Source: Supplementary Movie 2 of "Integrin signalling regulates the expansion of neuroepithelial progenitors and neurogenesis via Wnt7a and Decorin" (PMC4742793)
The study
The authors electroporate integrin beta-1 constructs into the midbrain (mesencephalon) neuroepithelium of chick embryos at E2 and test what raised integrin signalling does to neural progenitors.

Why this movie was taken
It belongs to the live imaging of electroporated tissue; a companion movie shows cells with wild-type human integrin beta-1 as control. Here cells carry a constitutively active integrin beta-1 (CA*β1). Co-electroporated cytoplasmic GFP (shown in grey) fills the expressing cells, cell bodies and processes; unlabelled neighbours are dark. Midbrains were dissected 24–48 h after electroporation, sectioned by hand, embedded in collagen and imaged at 37 °C on a spinning-disk confocal (20x; stacks of 140 planes, 0.5 µm apart). Single panel; the apical (ventricular) surface is at the bottom, basal (pial) at the top. Frames are 5 min apart; no clock or scale bar is visible in the two frames seen. Yellow arrows were added by the authors to mark what they follow.

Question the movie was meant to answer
How do the bodies of CA*β1-expressing cells behave over time within the neuroepithelium, and does this differ from normal?

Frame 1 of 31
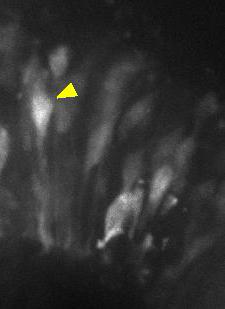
The midbrain neuroepithelium is a pseudostratified sheet in which each progenitor spans from the ventricular (apical) surface to the pial basement membrane, with its nucleus held in a swelling along a thin process. In neuroepithelia generally, the nucleus moves with the cell cycle: basally in G1, away from the ventricle through S phase, then back in G2, driven by actomyosin and microtubule motors, to divide at the apical surface. Newborn neurons instead withdraw their apical attachment and settle basally. Integrin beta-1 heterodimers bind matrix such as laminin and signal inside the cell, so locking the receptor active could alter adhesion, polarity, nuclear movement or the decision to leave the cycle.

Here, GFP fills a scattered set of electroporated cells among dark neighbours. The arrowed cell holds its body far from the ventricle, while a slender process appears to run from it down to the ventricular surface, consistent with a progenitor that is still apically anchored and probably in G1 or S. Other elongated bodies sit at different depths, as expected of unsynchronised cycling, and one broad cell lies near the ventricle with a bright foot reaching toward it. Elongated apicobasal shape is therefore retained, but one frame cannot reveal direction of movement, and basal attachments are not resolved.

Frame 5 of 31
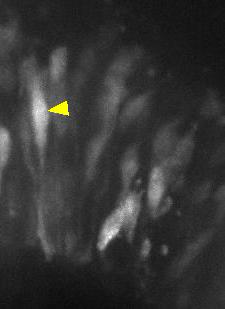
Over these 20 minutes the arrowed progenitor reshapes its body without clearly moving it. The broad teardrop thins into a longer spindle that tapers at both ends, while its centre shifts slightly toward the ventricle, no more than the apical end of its process does, so tissue drift could account for that. The process still appears to reach the ventricular surface, which argues against delamination. Elongation could mean the nucleus is being squeezed through a narrow path between packed neighbours, perhaps before apical movement, but GFP does not mark the nucleus, and rotation or a focus change could also narrow the profile.

The broad cell near the ventricle changes more: its thin apical foot disappears as the body slumps toward the surface and becomes a slanted wedge. This could be late apical nuclear movement, but no mitotic rounding is visible, and small GFP-filled scraps lie in the dark gap beside it, so a damaged or retracting cell is an equal possibility. Most other bodies keep their depth, so CA*β1 has produced no obvious mass displacement here.

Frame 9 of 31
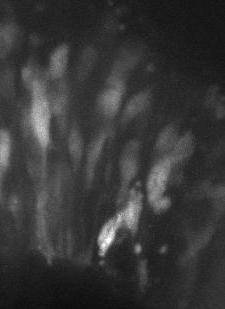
The arrowed progenitor keeps its body basal for another 20 minutes, still a long spindle at nearly the same depth that narrows abruptly into a process reaching the ventricular surface. It broadens by only about a tenth, remains longer than at the start, and overlaps a dimmer body on its basal side, so the change may not be its own. Neither a return to the teardrop nor the start of apical migration is clear; passive squeeze from packed neighbours would explain such small fluctuations. The cell remains anchored and has not delaminated.

The clearest change is next to it, where a dim body seems to advance toward the ventricle over about ten minutes, then holds as a compact spindle at mid-depth. This could be a brief nuclear translocation driven by actomyosin or microtubule motors, though a cell entering the focal plane would look similar.

The broad cell near the ventricle neither rounds up nor divides. It narrows into two limbs arching over a dark gap, perhaps around an unlabelled neighbour, or as two overlapping cells, which makes late apical nuclear movement less likely. CA*β1 cells are still changing shape, with no coordinated displacement so far.

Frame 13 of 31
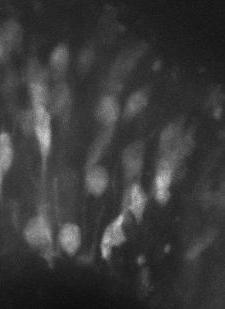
At least two CA*β1 progenitors are now probably making the rapid apical nuclear movement typical of G2, so constitutively active integrin does not block this step. The mid-depth spindle beside the arrowed cell rounds up and travels in successive steps to just above the ventricle within about 15 minutes, which supports the translocation I suggested earlier. Such steady, directed travel suggests motor-driven movement, in other neuroepithelia by actomyosin or dynein. A second body also bulges into the narrow tract farther basally, then rounds at mid-depth with a thick process trailing behind.

Another body descends along the arrowed progenitor's process and swells near the ventricle. It is probably a separate, overlapping cell, because the arrowed body stays basal, shifting only slightly apically; this makes its own apical foot harder to trace. The rounded cells could be approaching mitosis, but none visibly divides. The two limbs of the broad cell now look like two bodies linked by a thin bridge, favouring overlapping cells.

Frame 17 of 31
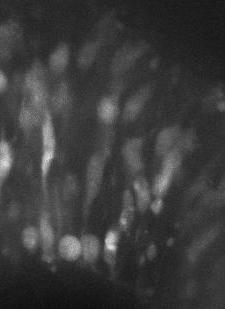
CA*β1 progenitors are now completing apical nuclear movement and at least one has probably divided at the ventricle. The rounded mid-depth body descends steadily for about 15 minutes, then stops beside the first arrival, which has swelled into a near-perfect sphere, as in mitotic rounding. Behind the second body, the trailing process broadens into a spindle, perhaps a following cell in the same tract.

Below the arrowed progenitor, the broad body resolves into two side-by-side bodies, one round and one elongating. This fits cytokinesis with both daughters still apical, though overlapping cells drifting apart would look similar.

The arrowed body slims and creeps apically by roughly a quarter of its length while basal neighbours hold their depth, so this slow shift is probably real movement; its process persists.

The bright irregular cell near the ventricle becomes beaded and breaks into compact pieces, suggesting fragmentation, possibly apoptosis, so its "two bodies" may have been early break-up.

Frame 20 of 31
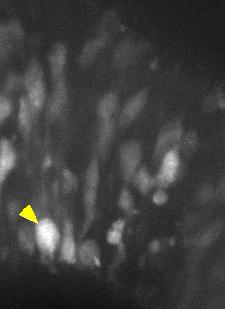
The arrowed CA*β1 progenitor now makes its rapid apical translocation, probably the G2 nuclear movement. After more than an hour held basally, its body drops from mid-depth to just above the ventricle within about ten minutes, then slows and rounds up. Cytoplasm swells the apical process ahead of the body, forming a teardrop that shortens into a bright ovoid, while a faint basal strand with a small GFP bead trails behind. This suggests the soma slides along a retained process, perhaps squeezed by actomyosin from behind or pulled by dynein. The rounding fits mitotic entry, but no division is visible yet.

The arriving soma slides over the elongated member of the side-by-side pair and hides it, while the round member stays beside the ventricle. The hidden body may be a daughter or may have included the arrowed cell's own filling foot; the equal, abrupt split seen earlier still makes division the likelier reading.

The neighbouring sphere lengthens into a slim apical column, as a cell leaving mitosis might, although no sister is resolved. The fragmenting cell stays beaded, supporting probable apoptosis, and a second cell nearby bulges out a small round piece at its apical end, much smaller than a mitotic sphere.

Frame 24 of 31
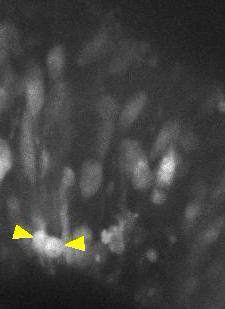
The arrowed CA\*β1 progenitor completes mitosis next to the ventricle, so constitutively active integrin blocks neither apical nuclear movement, rounding nor division in this cell. It holds as a bright sphere for about 15 minutes, then within one five-minute step becomes two smaller, touching bodies, which the authors' arrows mark. Such an abrupt split fits anaphase and actomyosin-driven cytokinesis. The daughters lie side by side with a slight tilt, so the cleavage plane is roughly perpendicular to the ventricular surface; that alone does not tell us their fates. A faint strand rises from one daughter, perhaps the inherited basal process.

Nearby, the long spindle shortens and moves steadily down to the ventricle. A body behind it in the same tract then drops quickly to mid-depth and rounds, probably another G2 translocation. The slim apical column thins into a process apparently linked to a mid-depth body, though overlap is possible. The beaded cell breaks into rougher clumps, strengthening probable apoptosis.

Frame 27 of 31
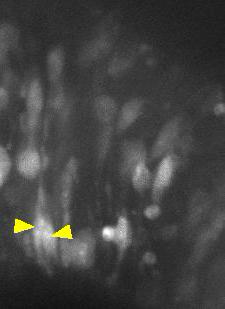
The two CA\*β1 daughters are leaving mitosis and regaining a neuroepithelial shape. Over 15 minutes they stretch along the apicobasal axis, draw close together and shift their bodies slightly basally. Fine GFP-filled feet still reach toward the ventricle, and a tapering basal process becomes clearer above them. This fits re-spreading as cortical tension relaxes in early G1, with apical contact probably kept by both. Neither has delaminated, but their fates remain open and their overlap hides which one owns the basal process.

Apical translocation continues around them. The rounded mid-depth body reaches the ventricle within about ten minutes, joining the cell already there, while in another tract a long spindle gathers into a sphere at mid-depth, trailing a thin process. The slim column's cytoplasm thickens farther basally as its apical part thins, perhaps a G1 return.

The fragmenting cell now shows a compact bright sphere, consistent with an apoptotic body, beside an elongated piece with an apical strand, possibly a separate intact cell.

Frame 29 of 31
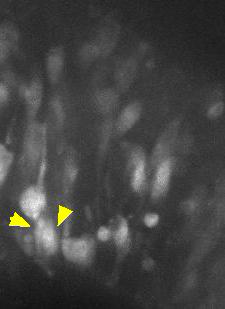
A further CA*β1 progenitor is making the apical nuclear movement, probably in late G2. The mid-depth sphere descends steadily over ten minutes, by almost two of its own diameters, and is now just basal to the arrowed daughters, its apical side narrowed to a point. It stays round while travelling, so it has probably begun rounding before it reaches the surface; a motor- or actomyosin-driven slide within its process would produce this, though its own process is not resolved.

The bright, thin strand beside it runs past its flank down to the daughters, so it is more likely a daughter's basal process. It brightens and can be followed farther basally than before, along the line where the mother's bead-bearing strand lay. Cytoplasm refilling a retained, inherited process would look like this, but so would a process growing anew.

The arrowed daughters stay side by side near the ventricle as elongated, overlapping bodies, with a thin foot still reaching the surface. They have neither clearly separated nor delaminated, consistent with early G1 before any marked basal return.

Next to them, the cytoplasm at the ventricle gathers into a compact mass broader than a single mitotic sphere, probably two or more crowded cells, since several bodies have arrived there. The probable apoptotic sphere becomes lumpy, then smaller and dimmer, consistent with continuing fragmentation.

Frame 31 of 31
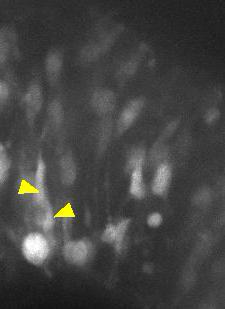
The two CA*β1 daughters now begin their basal return, probably in early G1, and they do not leave together. Within ten minutes, GFP-filled cytoplasm thickens along the bright basal strand while one body stays near the ventricle; then that body lifts too, leaving the arrowed pair in tandem, one spindle above the other. The strand is thus continuous with the leading daughter. In mouse cortex the daughter that inherits the basal process also starts back before its sister [PMC5931692], which would fit this order, although inheritance itself is not shown here.

The arriving cell passes them in the opposite direction and reaches the ventricle as a bright sphere, probably entering mitosis. Its bulk might help displace the daughters basally, as apical nuclear traffic is thought to do in mouse neuroepithelium [PMC5931692]. The neighbouring mass also becomes rounder and nearly as compact as that sphere, favouring mitotic rounding, while the small sphere and elongated piece merge into an angular clump.

Thin feet persist at the ventricle, but their owners and the daughters' fates are unresolved. CA*β1 thus permits apical descent, division and basal return here; whether timing is altered needs the control.

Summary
Midbrain progenitors span a pseudostratified epithelium and divide at the ventricle, so their nuclei must travel apically before mitosis and return basally afterward. Here GFP fills cell bodies, and nuclear position is inferred from them. The arrowed CA*β1 progenitor keeps its body basal for over an hour, changing shape while apparently retaining an apical process. It creeps apically by about 80 min, then drops rapidly to just above the ventricle and rounds by 95 min, probably in late G2 to mitosis. By 115 min the sphere has split abruptly into two side-by-side daughters. They elongate by 130 min, and by 150 min both bodies lie farther basal, in tandem, probably in early G1.

Other CA*β1 cells move apically at different times from about 45 min, as unsynchronised cycling predicts, and one beside the arrowed cell's process probably divides at the ventricle at about 75 min. At 150 min one late arrival sits as a bright sphere at the ventricle, beside another rounded body. One irregular cell appears to fragment, and no cell visibly delaminates.

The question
CA*β1 cells can move apically, round, divide at the ventricle and send daughter bodies basally. The arrowed cell shows this sequence: basal body (frames 1–17), apical arrival and rounding (frame 20), division (by frame 24), elongated daughters (frame 27) and basal return (frame 31). Constitutively active integrin therefore does not abolish interkinetic movement, at least in this cell, and neighbours support apical movement more widely.

The wild-type β1 companion movie shows the same order. Its first followed cell also makes its final drop in about ten minutes, rounds for about 30 minutes and divides; the second also rounds and divides at the ventricle. Here rounding lasts about 15–20 minutes. Wild-type daughters lie in tandem about 5–15 minutes after division, against about 35 minutes here, but a handful of cells cannot show a difference. The pattern is therefore qualitatively normal. It is not the whole range for this construct: companion movies follow other CA*β1 cells that divide away from the ventricle, and no such division is seen in this field. Whether speed, dwell time, division position or fate changes needs many tracked cells; unlabelled neighbours are invisible here.

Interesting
First, the daughters return basally out of step, one ahead of the other (frames 29–31), the leader continuous with a bright basal strand. It may have inherited the mother's process, as early-leaving sisters do in mouse cortex [PMC5931692]. Regrowth is the alternative: human neuroepithelial cells retract the process in mitosis and both daughters regrow it [PMC5290330], and a companion CA*β1 movie is described as showing re-extension. The staggering is fairly clear; its cause is a guess. Membrane-GFP imaging with sparse labelling, followed by Sox2 and HuC/D staining of tracked daughters, would test it.

Second, a rounded cell reaches the ventricle as the daughters leave (frames 29–31). Its bulk may push them basally through crowding. The timing is moderately secure, but causation is not, since cells overlap in depth. Three-dimensional tracking with a nuclear marker, and blocking incoming cells with an S-phase inhibitor, could separate passive displacement from active movement.

Third, a bright cell near the ventricle becomes beaded and breaks up (from about frame 14), probably by apoptosis, although an intact overlapping cell confuses the later frames. Nearby, a second cell appears to shed a small sphere (frames 17–27), and GFP-filled scraps lie beside them from the start. The cause could be CA*β1 signalling, electroporation or slice damage. A live caspase-3 reporter, counted in CA*β1, wild-type β1 and GFP-only slices, would distinguish these.

